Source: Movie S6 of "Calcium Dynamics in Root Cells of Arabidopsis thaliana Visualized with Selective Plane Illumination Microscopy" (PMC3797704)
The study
The authors use light-sheet microscopy (SPIM) with two-channel FRET detection to image calcium in the roots of living Arabidopsis seedlings, which are kept vertical with the root in solution, and test the method with different chemical stimuli.

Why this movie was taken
It records the cytosol of a root tip challenged with L-glutamate (1 mM final, added to one corner of the imaging chamber). The 12-14 day-old seedling expresses the calcium sensor Cameleon YC3.6 in the cytosol (NES-YC3.6). Single panel, a single optical plane. False colour shows the FRET ratio (cpVenus over CFP); a higher ratio means higher calcium. The paper notes that horizontal lines in SPIM images can come from shadows within the light sheet. 111 frames; playback is 4 times real time, but the frame interval is not stated for this movie (single planes were typically taken at 2-10 Hz). No clock or scale bar is visible in the frames supplied; root diameter is about 100 µm.

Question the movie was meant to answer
Does cytosolic calcium in the root tip change after glutamate is added, and if so where, when and for how long?

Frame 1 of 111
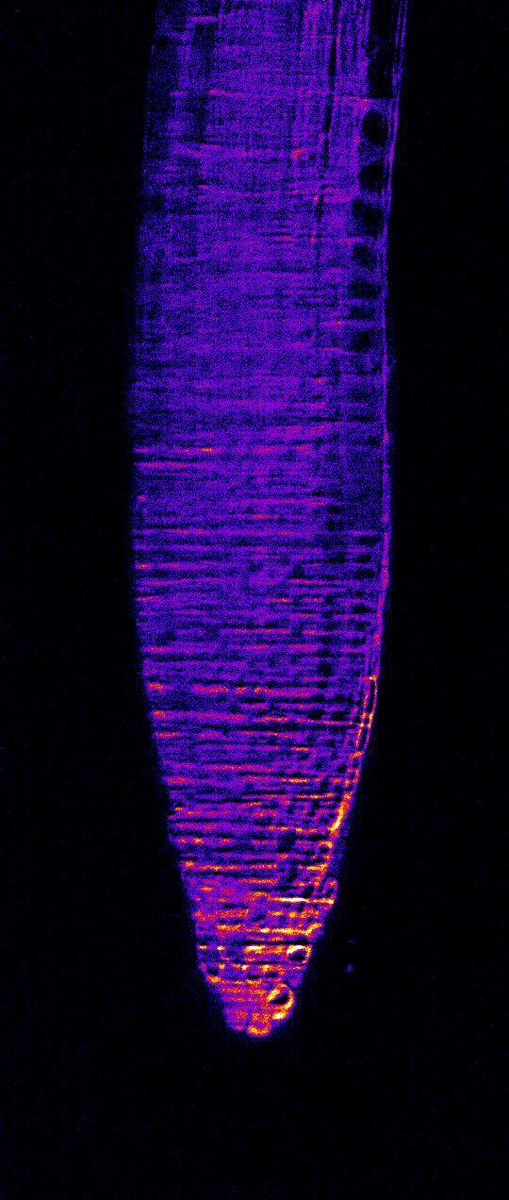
The root tip appears to be at rest, its cytosolic calcium held low against a steep inward gradient from wall and vacuole. At the apex, root cap cells shield the meristem; behind them small dividing cells give way to longer, vacuolated cells. In plant cells generally, pumps and exchangers keep cytosolic calcium near 100 nM, so briefly opened channels can produce a large signal. Cameleon YC3.6 reports this: calcium binding folds the sensor, raising energy transfer from CFP to cpVenus. Its export signal keeps it out of nuclei, so the dark holes ringed by signal are probably nuclei or vacuoles, most obvious in the cap and along one flank.

Glutamate will test whether these cells sense an amino acid arriving from outside. In other work, it depolarises root cells and triggers calcium entry, partly through glutamate receptor-like (GLR) channels.

For now the ratio is low through most of the meristem and the older tissue behind it, and higher in the cap and the outer cell files along one flank near it. That could be a real resting difference or uneven optics; the transverse stripes are probably light-sheet shadows, not calcium. One frame cannot show whether glutamate has arrived, so I treat this as a provisional baseline.

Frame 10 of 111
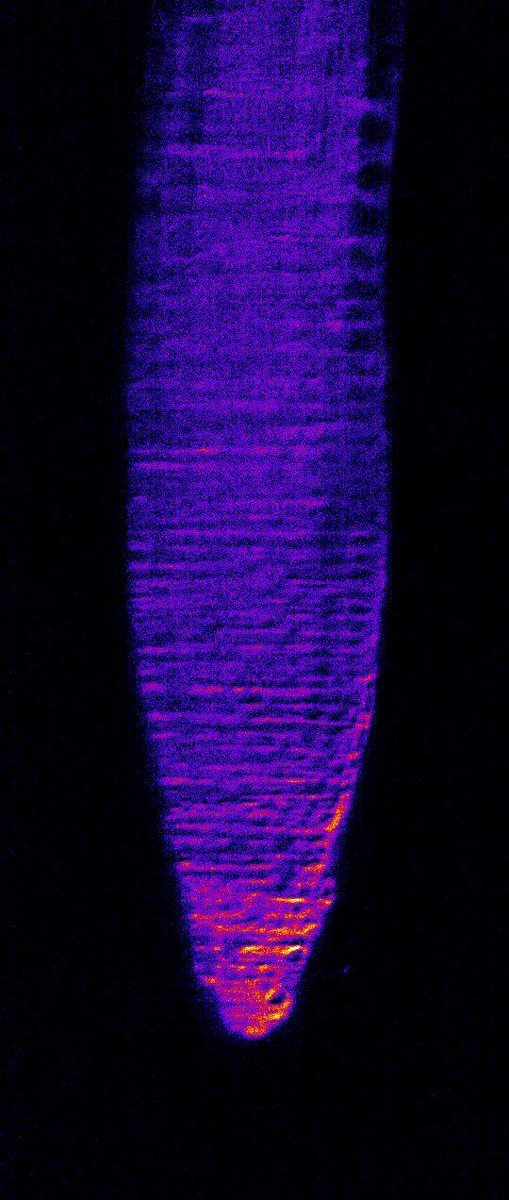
The root cells hold their resting calcium steady through frame 9. The higher ratio in the cap and along one flank neither spreads nor fades, so it is a stable pattern and not a passing transient, though optics could still contribute. Steady pumping against a small leak would give this stability.

At frame 10 the cells lose their sharp outlines all at once: cap vacuoles or nuclei partly fill in, and the brightest outer cells look dimmer. A real fall in calcium would lower the ratio but leave the cell borders crisp, so the root has most likely shifted out of the imaging plane. Because it hangs in solution, liquid disturbed by adding glutamate could have pushed it, but the frames do not show the addition itself.

No calcium rise is visible yet. If glutamate has just entered a corner of the chamber, it must still mix and reach the surface cells. Bending can also raise root calcium in other work, so an immediate response would need care.

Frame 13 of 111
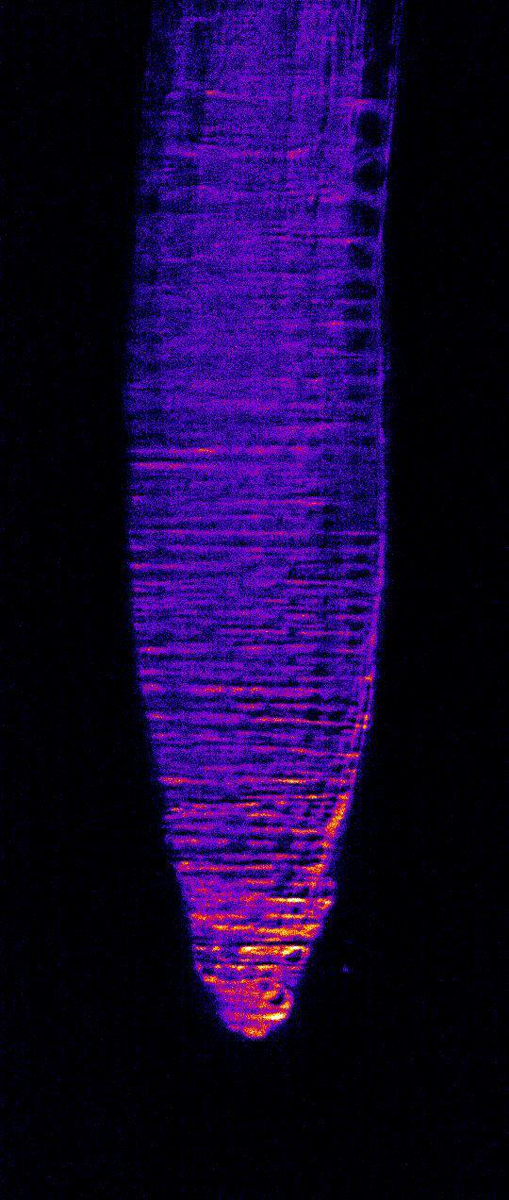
The root cells have not yet raised their cytosolic calcium. They lose definition further at frame 11, then recover it by frame 13, when the cap's dark compartments and the thin cytosol of the outer cells are crisp again. The cap and flank files brighten together with this sharpening and return to their earlier pattern, without a front spreading into the meristem or older tissue. Recovered contrast therefore explains the brightening better than calcium entry.

Earlier I favoured a shift of the root out of the plane, but its outline barely moves, so glutamate solution mixing in and bending the light is about as likely. Either would fit a liquid addition, though the frames do not show one.

If the root was nudged, the push has not visibly triggered a mechanical calcium response so far. Any glutamate signal still has to wait for the amino acid to reach the surface cells, and probably for channels there to open.

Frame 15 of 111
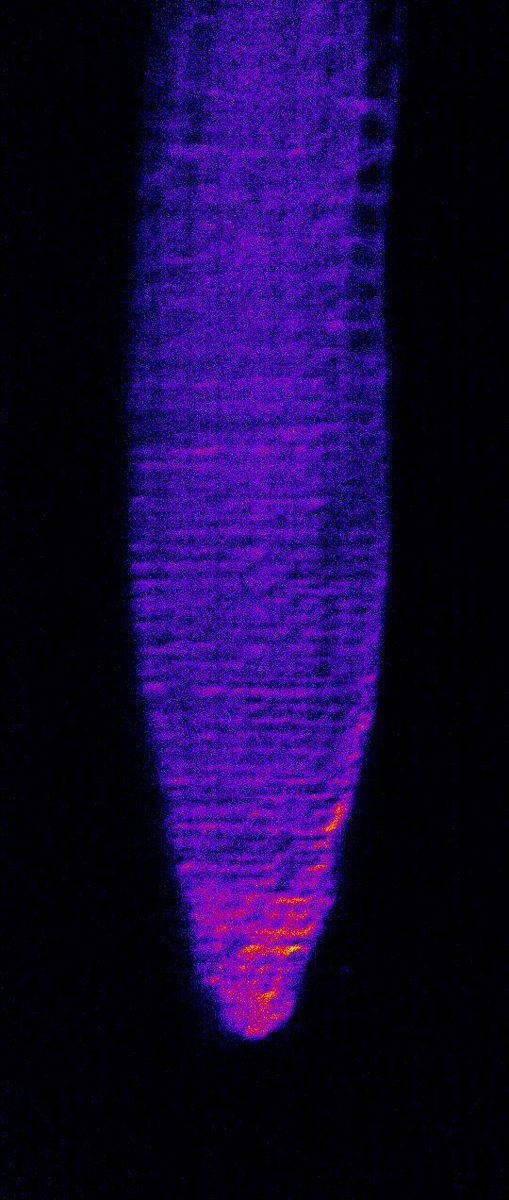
The root cells still hold their cytosolic calcium at rest, with no rise spreading from the cap, the surface cells or the older tissue. They keep the frame 13 pattern through frame 14, then lose definition again at frame 15: the cap's dark compartments fill in and the double line of thin outer cells merges into one soft band. Brightness drops most where fine cytosolic strands were brightest, as expected if light from cytosol and compartments is mixed by blur rather than if pumps lowered calcium in every cell at once.

Because the blur came, cleared and returned while the tip stayed almost in place, a passing disturbance such as unevenly mixed solution, or slight sway through the plane, fits better than one lasting displacement. That would suit glutamate spreading through the chamber, but nothing here shows it has reached the cells. A small early calcium change could be hidden in this frame.

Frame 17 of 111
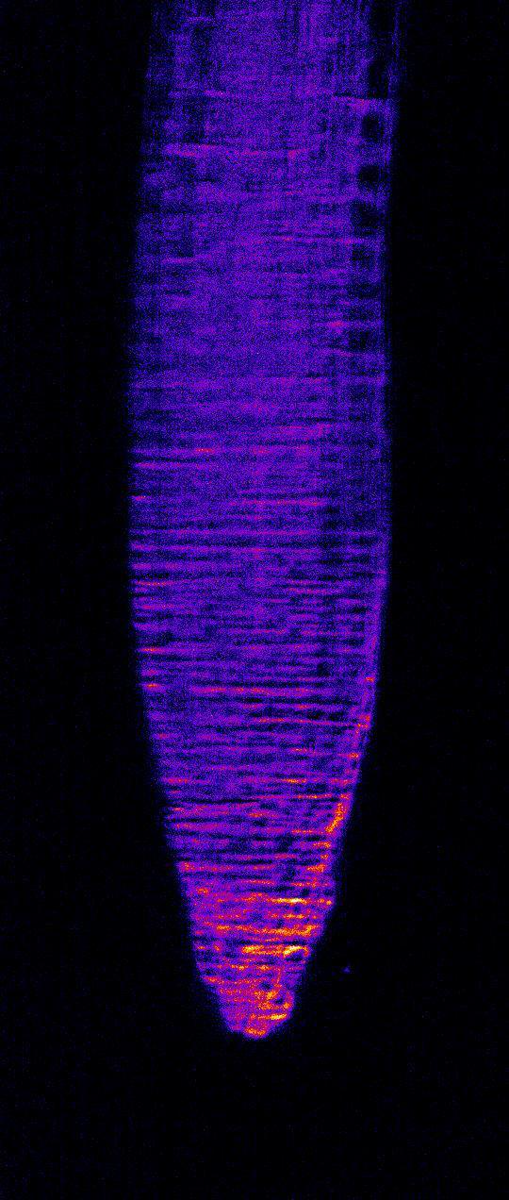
The root cells still show no convincing calcium rise. They stay blurred at frame 16; then, within one frame, the cap and the outer files on its flank regain most of their contrast at frame 17, and their dark compartments, probably nuclei or vacuoles, reopen in step. The cytosol around them brightens as the spaces darken, so returning sharpness explains the change; calcium entering the cells would raise the cytosolic ratio without clearing the compartments. The transverse bands across the meristem sharpen too, while the older tissue behind it stays low, with no front moving through it.

This second recovery is still partial, but it supports a passing optical or mechanical disturbance, and suggests that the tip is coming through it with its resting gradient intact. A small rise confined to the cap could still hide within the sharpening. A real glutamate response should lift the ratio clearly above the earlier sharp frames, or extend to cells that have stayed low, and neither is evident yet.

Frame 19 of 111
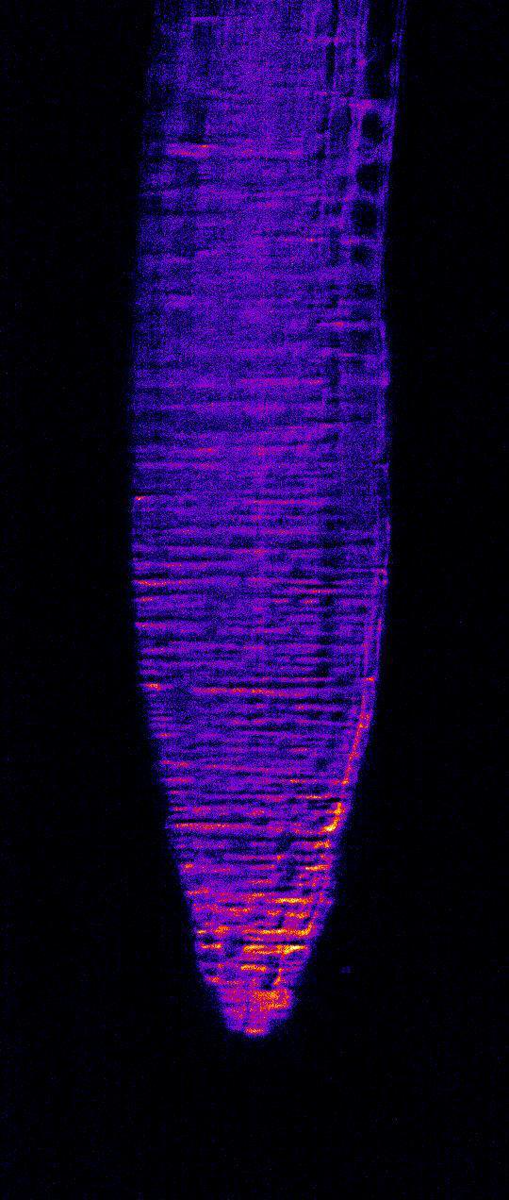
The surface cells on one flank still show no clear calcium response, but their anatomy is now easier to read. Behind the meristem, the dark spaces are probably vacuoles that press the cytosol into a thin layer against the wall. From frame 17 to 19 this layer appears as a fine outer line and as rims around the spaces, and a neighbouring inner file emerges too. The spaces stay dark and the deeper tissue stays low, so resolving thin cytosol explains the brighter rims better than calcium entry.

The cap changes the other way: its rounded compartments blur and the extreme apex dims slightly, while the flank file just behind it becomes a sharper, more continuous line. Such opposite changes suggest the root is tilting slightly through the plane, more than I allowed at frame 15, though uneven mixing could contribute. A small rise in these outer cells, likely among the first to meet glutamate, cannot be excluded.

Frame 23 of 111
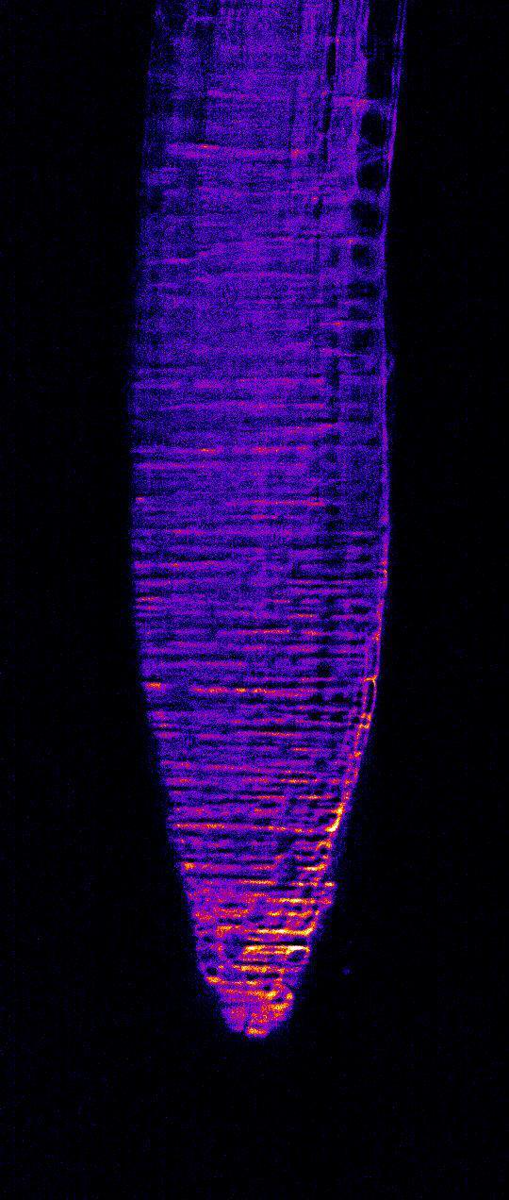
The surface cells beside the meristem still show no convincing calcium response. From frame 21, and clearly by frames 22 and 23, one elongated cell on the flank resolves into a closed rim of cytosol around a dark interior, probably a large vacuole. Cells just tipward of it do the same, and the cap's compartments reopen. The rims look brighter than at frame 19, but the interiors darken in step and the meristem and older tissue stay low, so sharper focus explains most of the gain.

From their position, these thin outer cells are probably lateral root cap, the sheath over the meristem that helps explain why high ratio runs from the cap along the flank. They would be among the first cells to meet glutamate, so a small local rise is worth watching for. Cap and flank now sharpen together, which weakens the tilt I favoured at frame 19; a passing optical disturbance or sway fits as well.

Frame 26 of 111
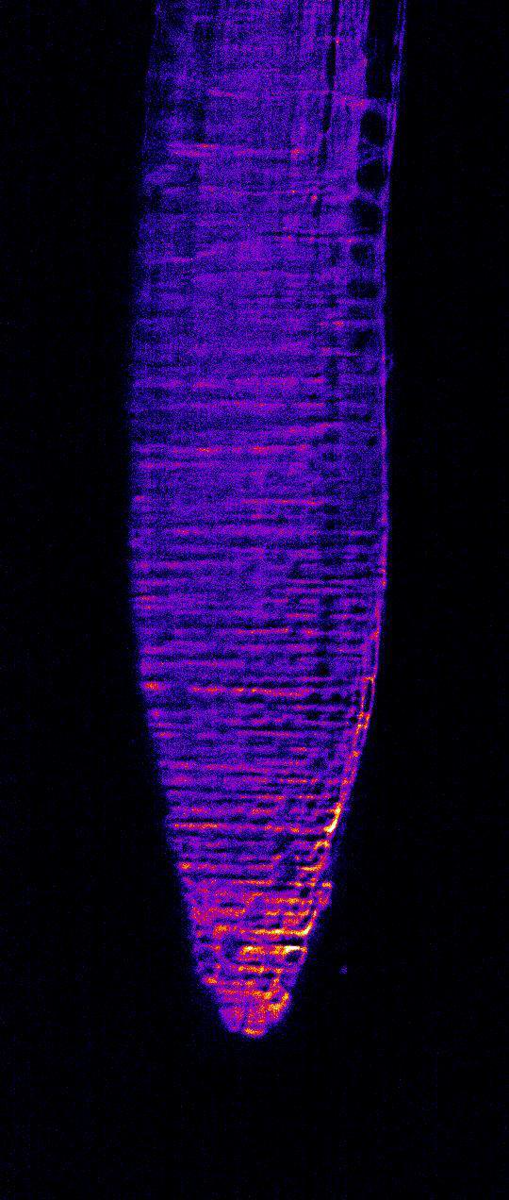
The root cells keep their cytosolic calcium at its resting pattern, and the outer cells show no response. The lateral root cap cell resolved at frame 23 keeps a closed rim of cytosol around a dark interior through frame 26, and its rim gains no lasting brightness. By frame 26 its rim and the cap's finest strands are slightly softer and dimmer, while the meristem and older tissue stay low; a small loss of sharpness explains this better than calcium being pumped out.

The steadier view also refines my first reading of the transverse bands as light-sheet shadows. Near the flank, many are short segments confined to single files and alternating with dark spaces, so some are probably cytosol near the end walls of short meristem cells, between nuclei or small vacuoles. Longer bands crossing many files could still be shadows.

If glutamate has been added, it has either not reached these cells or not yet triggered detectable calcium entry.

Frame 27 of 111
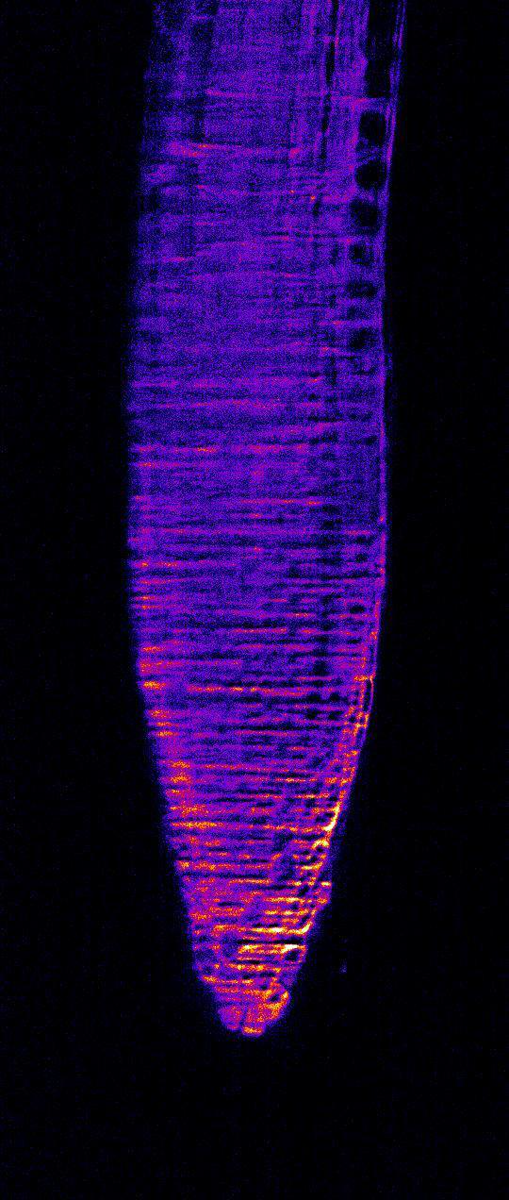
The outer cells beside the meristem now appear to be raising their cytosolic calcium, the first change that looks like a response to glutamate. Within one frame the Cameleon ratio climbs most on the flank that had stayed low, in a strip from just behind the cap to about mid-meristem, strongest near the surface and fading inward. The gain covers spaces between the bands as well as the bands themselves, so it is not just sharper focus. The older tissue behind changes little and the extreme apex does not gain.

On the opposite flank, the files just inside the lateral root cap rise as well, more weakly. Their dark spaces brighten along with their rims, so calcium entry is likely there too, although the root moves by up to about a micrometre in these frames.

A surface-first rise fits glutamate reaching the exposed cells and opening plasma membrane channels, probably including GLRs, faster than pumps can clear the calcium. The modest asymmetry may mean that glutamate arrived slightly earlier on one side, though tilt or lighting could contribute. The rise must persist or spread to be confirmed.

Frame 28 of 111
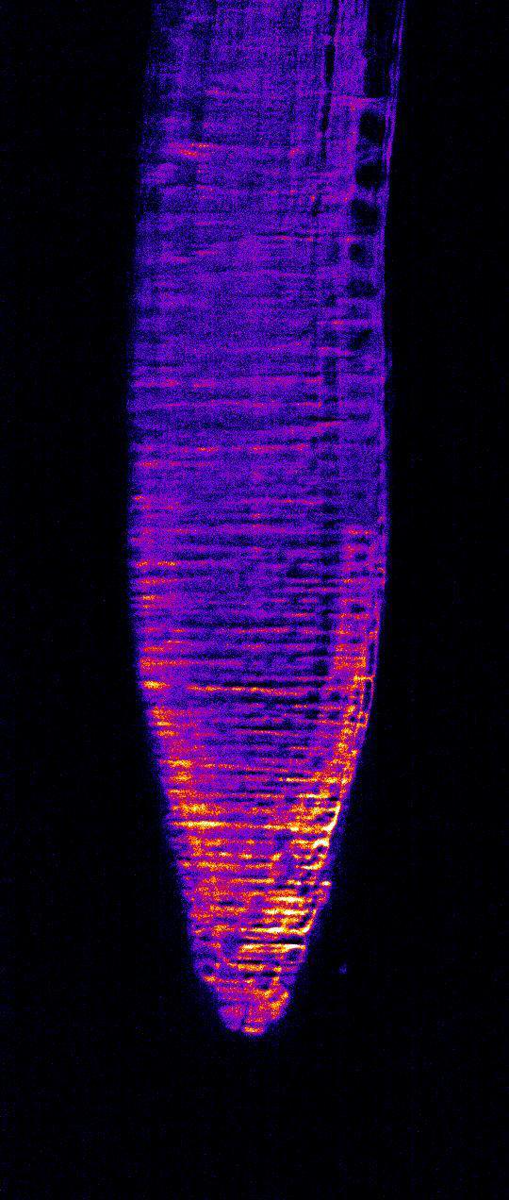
The root tip is now clearly raising cytosolic calcium, confirming frame 27's rise. The Cameleon ratio climbs along both flanks, across the full width of the meristem just behind the cap, and into the inner cap. Cell outlines barely change while cytosol between the bands brightens, so calcium entry explains this better than focus. The two flanks differ by no more than about a frame, so the earlier asymmetry was at most a brief lead.

Beside the lateral root cap, the file just inside its thin outer cells, probably epidermis, responds strongly and farther from the tip than before. Its strong signal ends abruptly, apparently at a cell boundary, as if the cells on either side respond with different strength. The outermost rims gain less, perhaps because their cytosol is so thin.

Farther back, the meristem core stays low, but the outer files of the older tissue are beginning a weak rise, most visible as one brighter patch on the flank opposite the lateral root cap. Glutamate probably opens channels in exposed cells first; inner cells could respond through glutamate seeping along walls or signals from neighbours. The extreme apex still does not gain.

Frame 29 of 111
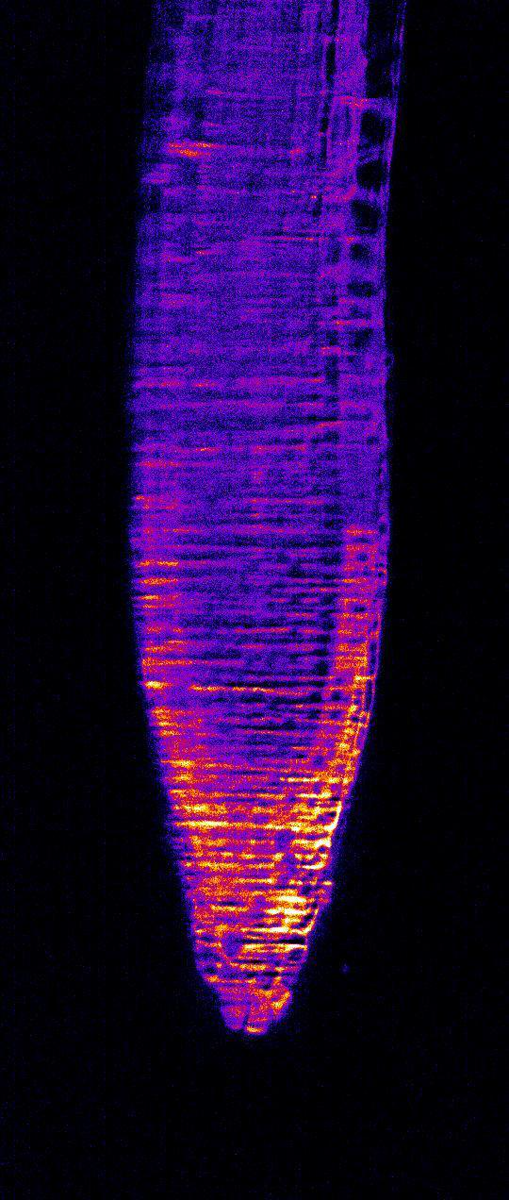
The responding cells keep accumulating cytosolic calcium, and cells farther from the tip are joining them. The Cameleon ratio climbs again in the probable epidermal file beside the lateral root cap, in the opposite flank, in the inner cap and across the meristem just behind it, so entry, or release from internal stores, still outpaces the pumps.

The strong epidermal signal still ends at the same cell boundary as in frame 28. Because that edge is confined to one side, a light-sheet shadow is unlikely. The cells just behind it are rising too, but less, so the edge marks a drop in response strength and not the limit of the response.

In the older tissue, the outer files on both sides rise modestly while overall sharpness stays the same, so this is better read as calcium than as focus. The central core farther back stays low. The extreme apex holds its level without sharing the gain, perhaps because the outermost cap cells respond weakly.

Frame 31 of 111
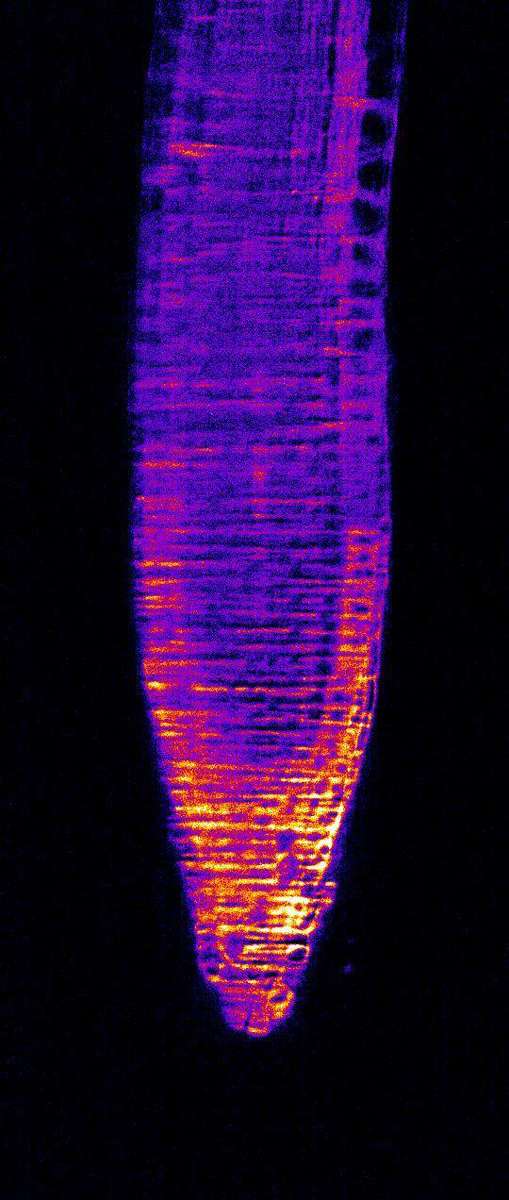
The calcium response is now plain in the older tissue, while the tip stays high. On the lateral root cap side, the file just inside the large vacuolated surface cells raises its Cameleon ratio over both frames, along its whole visible length and within its cytosol.

The stretch between this file and the strongly responding epidermis is rising as well, at lower strength. The rise gathered pace first in the epidermis beside the meristem, then in this stretch, then in the older file, each about a frame apart, and the opposite flank shows a similar tip-to-base delay. That sequence would fit a signal relayed from cell to cell away from the tip, glutamate reaching the tip before the older surface, or channels that open more slowly in older cells; the frames do not separate these. The sharp epidermal edge, fixed since frame 28, then marks cells of different responsiveness and not a stalled front.

A small group of mid-root core cells brightens faintly. Near the apex one cap cell shows a brighter rim, but its dark compartment opens too, so focus may explain most of it. The meristem just behind the cap still gains, but by smaller steps, as though calcium entry and removal are approaching balance.

